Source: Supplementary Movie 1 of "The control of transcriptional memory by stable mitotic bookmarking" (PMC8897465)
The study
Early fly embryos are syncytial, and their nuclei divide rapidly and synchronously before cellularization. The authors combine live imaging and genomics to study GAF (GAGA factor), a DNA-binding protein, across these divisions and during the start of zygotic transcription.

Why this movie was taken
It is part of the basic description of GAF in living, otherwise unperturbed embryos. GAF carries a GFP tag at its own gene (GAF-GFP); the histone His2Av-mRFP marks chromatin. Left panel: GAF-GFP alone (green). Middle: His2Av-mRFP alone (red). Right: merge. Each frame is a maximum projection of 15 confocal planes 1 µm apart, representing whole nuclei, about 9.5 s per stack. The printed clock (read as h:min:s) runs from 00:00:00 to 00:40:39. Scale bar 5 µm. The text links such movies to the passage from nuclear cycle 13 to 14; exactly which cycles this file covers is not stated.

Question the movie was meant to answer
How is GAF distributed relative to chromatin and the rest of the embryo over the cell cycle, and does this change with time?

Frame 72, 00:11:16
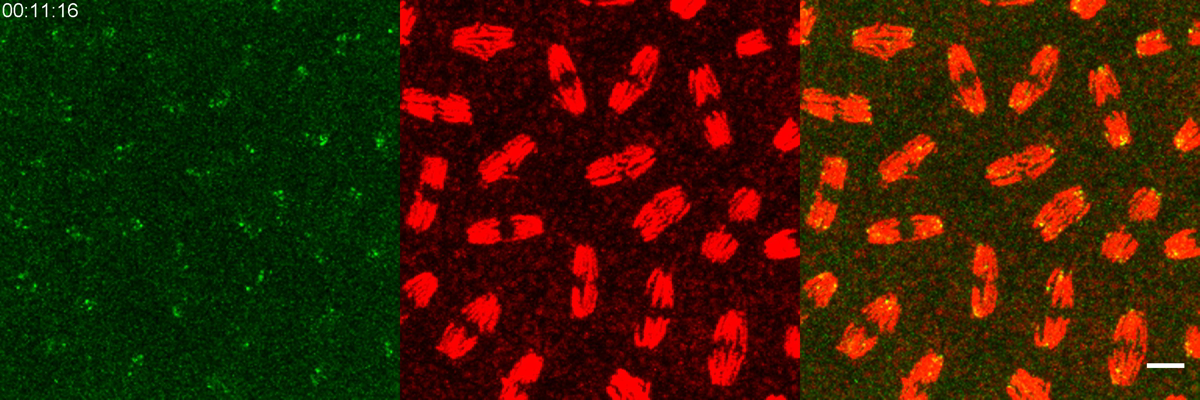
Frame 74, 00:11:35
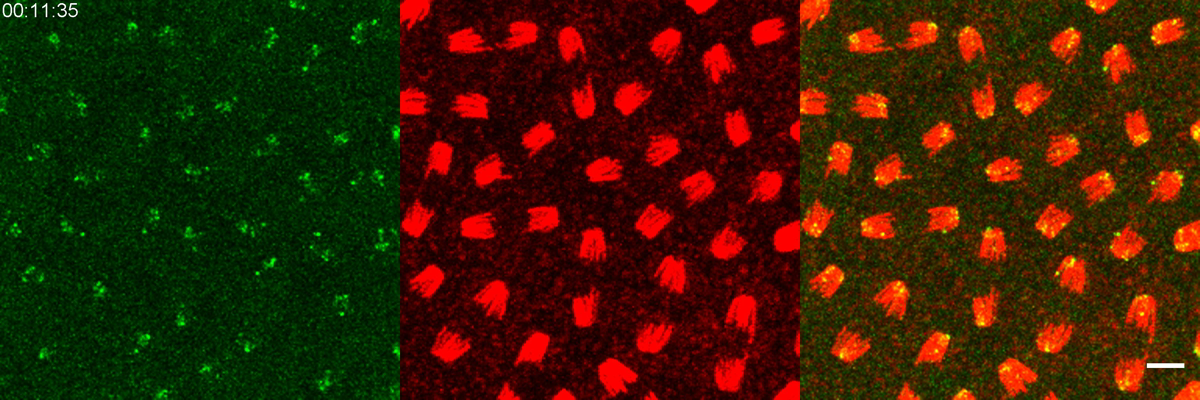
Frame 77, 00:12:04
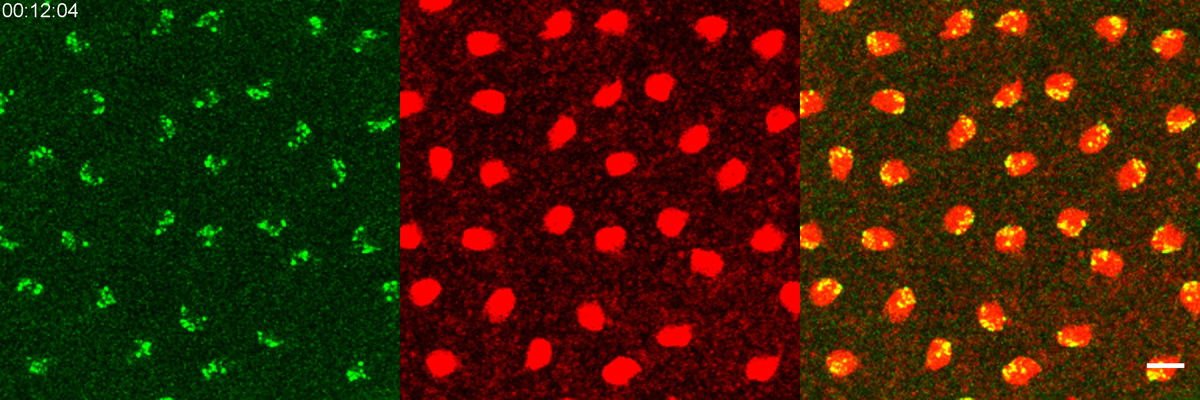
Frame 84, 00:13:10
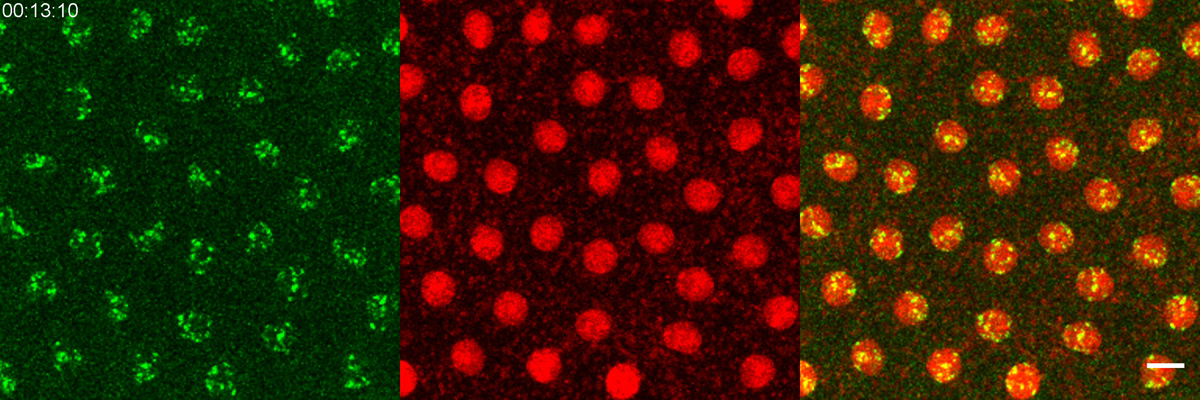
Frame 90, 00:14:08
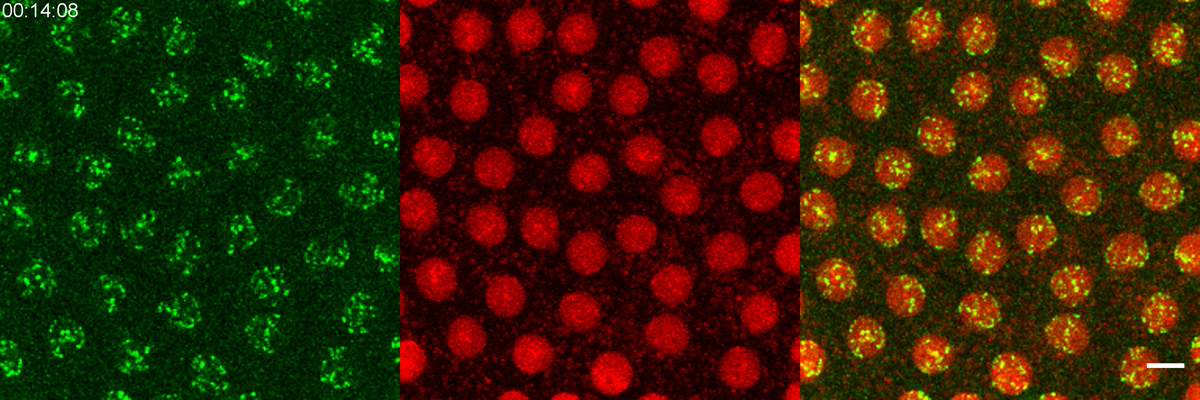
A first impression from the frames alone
GAF clumps empty as the nuclear pool mixes with cytoplasm, not as chromatin condenses. Seen: clumps remain bright while His2Av is already granular (frames 52, 154). They then fall with the diffuse nuclear pool, to half within about 10 s of it in most nuclei of the third mitosis, while cytoplasmic GAF rises. Inference: opening the nuclear boundary may collapse free GAF and drain fast-exchanging sites by dilution. Usual explanations invoke condensation or phosphorylation; a Cdk1-driven change at the same moment is not excluded.

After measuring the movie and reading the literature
GAF loss from clumps exceeds what dilution predicts
In dividing fly-embryo nuclei the DNA-binding protein GAF leaves its bright clumps far more completely than its loose pool is diluted, begins leaving while that pool is still rising, and returns in anaphase to telophase mostly without a rise in the loose pool, so dilution alone is an unlikely cause; what does cause it was not tested.

GAF sits in bright nuclear clumps over a dimmer diffuse pool. The first reader proposed that clumps empty because the nucleus opens and dilutes that pool. Tests of cause (envelope marker, kinase readout, mutants, prophase FRAP) cannot be run here, and one sham control failed in the second mitosis, so the claim below is narrow.

The timing observation largely holds. In 26 nuclei of the third mitosis and 13 of the second, clump and diffuse half-losses agree within 10 s in 85% and 100%, as cytoplasm brightens. In the third, clump timing follows diffuse timing rather than His2Av granularity; in the second neither correlation is significant.

Dilution alone does not account for the loss. Clumps retain 2.7% and 7.5% of their signal at metaphase (15% and 21% by a clipping-tolerant measure that still includes noise), whereas diffuse GAF retains 41-59% and 53-72%, depending on an unknown display offset. Clumps fall further in 39 of 39 nuclei.

Loss also begins before the pool falls. In the minute before mixing, clumps decline while diffuse GAF rises in 39 of 39 nuclei, and unclipped areas agree. A sham window 57 s earlier gives 1 of 23 in the third mitosis, where His2Av is unchanged, but 13 of 13 in the second. So a distinct onset is shown once; in the second it is a slow drift alongside condensation, with import possible. Cytoplasm has already risen by 1.5 levels, so slight leakage may have started.

On exit, clumps brighten above baseline with no local rise in diffuse GAF in 27/34, 48/68 and 11/17 chromatin masses (second, third, first exit). The remaining 20-35% fail, so import may assist. The paper's Fig. 1b, from three embryos, likewise shows nuclear GAF rebounding at telophase with flat cytoplasm.

I infer that retention in clumps drops reversibly in mitosis and that dilution contributes at most in part. Whether the change lies in GAF, its partners or chromatin is untested. Steep cooperativity remains a rival for entry alone. The data are one embryo, clipped 8-bit projections; no other movie films GAF through division.

The source reports displacement and whole-nucleus averages without separating pools. Nearest is Ikaros in mouse cells, which leaves in prophase and returns in anaphase under kinase control. What remains new is the within-nucleus comparison of clump and diffuse GAF: a new case of a known kind.

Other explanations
1. Dilution alone (first reader). For: half-times within 10 s; rho 0.77 in the third mitosis. Against: clump retention below free retention 39/39, early opposite signs 39/39, refilling without local rise in most objects. 0.07 as sole cause; about 0.5 as a contributor.
2. Cooperative or condensate threshold crossed by dilution. For: GAF forms droplets with nucleosomes in vitro (PMC11588057); would explain a disproportionate fall. Against: early loss while diffuse GAF rises, and refilling at similar levels, unless the threshold shifts. 0.12.
3. Chromatin condensation. For: second mitosis, where clump decline, diffuse rise and His2Av granularity drift together and granularity half-time leads by 17 s. Against: no His2Av change in the early window of the third mitosis; refilling on compact chromatin. 0.12; changes invisible to His2Av remain possible.
4. Clipping, projection, focus, bleaching. Against: unclipped thresholds agree; signal recovers; third-mitosis sham 1/23. Exact leads are approximate. 0.1.
5. Leak begins early but is outpaced by release. For: cytoplasm +1.5. Compatible with the best explanation.

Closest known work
PMC12457614 (passages opened) is nearest in mechanism: Ikaros, a zinc-finger factor, leaves condensing chromosomes in prophase and returns to pericentric regions in anaphase in mouse pre-B cells, driven by kinase PBK and rapidly reversed by inhibitor. Same order of loss and return. Left as new: GAF in fly embryos, with clump and diffuse pools compared in the same nuclei.
PMC8897465 (source, opened): same protein, movie and overall fall/rebound; only averages.
PMC8823707 (passages opened): chicken cells, most interphase chromatin proteins leave around NEBD although the barrier weakens early; similar timing, proteomics.
PMC12268169 (passages opened): RICS; immobile Zelda falls as chromatin condenses, GAF immobile fraction near constant nc10-13; no GAF entry kinetics in passages read.
PMC8079149 (passages opened): GAF retained in small mitotic foci; no kinetics.
PMC6281682 (passages opened): Zelda goes to cytoplasm in mitosis and returns at exit.
PMC11588057 (passages opened): GAF-nucleosome droplets in vitro.
PMC8426247 (passages opened): ASH1 mitotic retention; cites Polycomb loss.
Abstracts only: PMC4359306 and PMC5337899, mitotic linker phosphorylation of zinc-finger proteins; PMC12618267, GAF DNA-binding domain has one zinc finger, so that route cannot be assumed for GAF (inference).

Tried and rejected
MCP-GFP movies as a free nuclear reporter: green overlaps mitotic chromatin. Movie 2 as replicate: no division. 30th-brightest pixel: clipped; replaced by rank 150/250 and unclipped thresholds. Diffuse 85% crossing in the second mitosis (-100 s): baseline artefact. Early release as a distinct event in BOTH mitoses: withdrawn after the sham passed 13/13 in the second. Strictly unchanged free GAF at exit: narrowed, since 7/34, 20/68 and 6/17 objects do not meet the strict criteria. Absolute concentrations: not possible, display offset unknown.

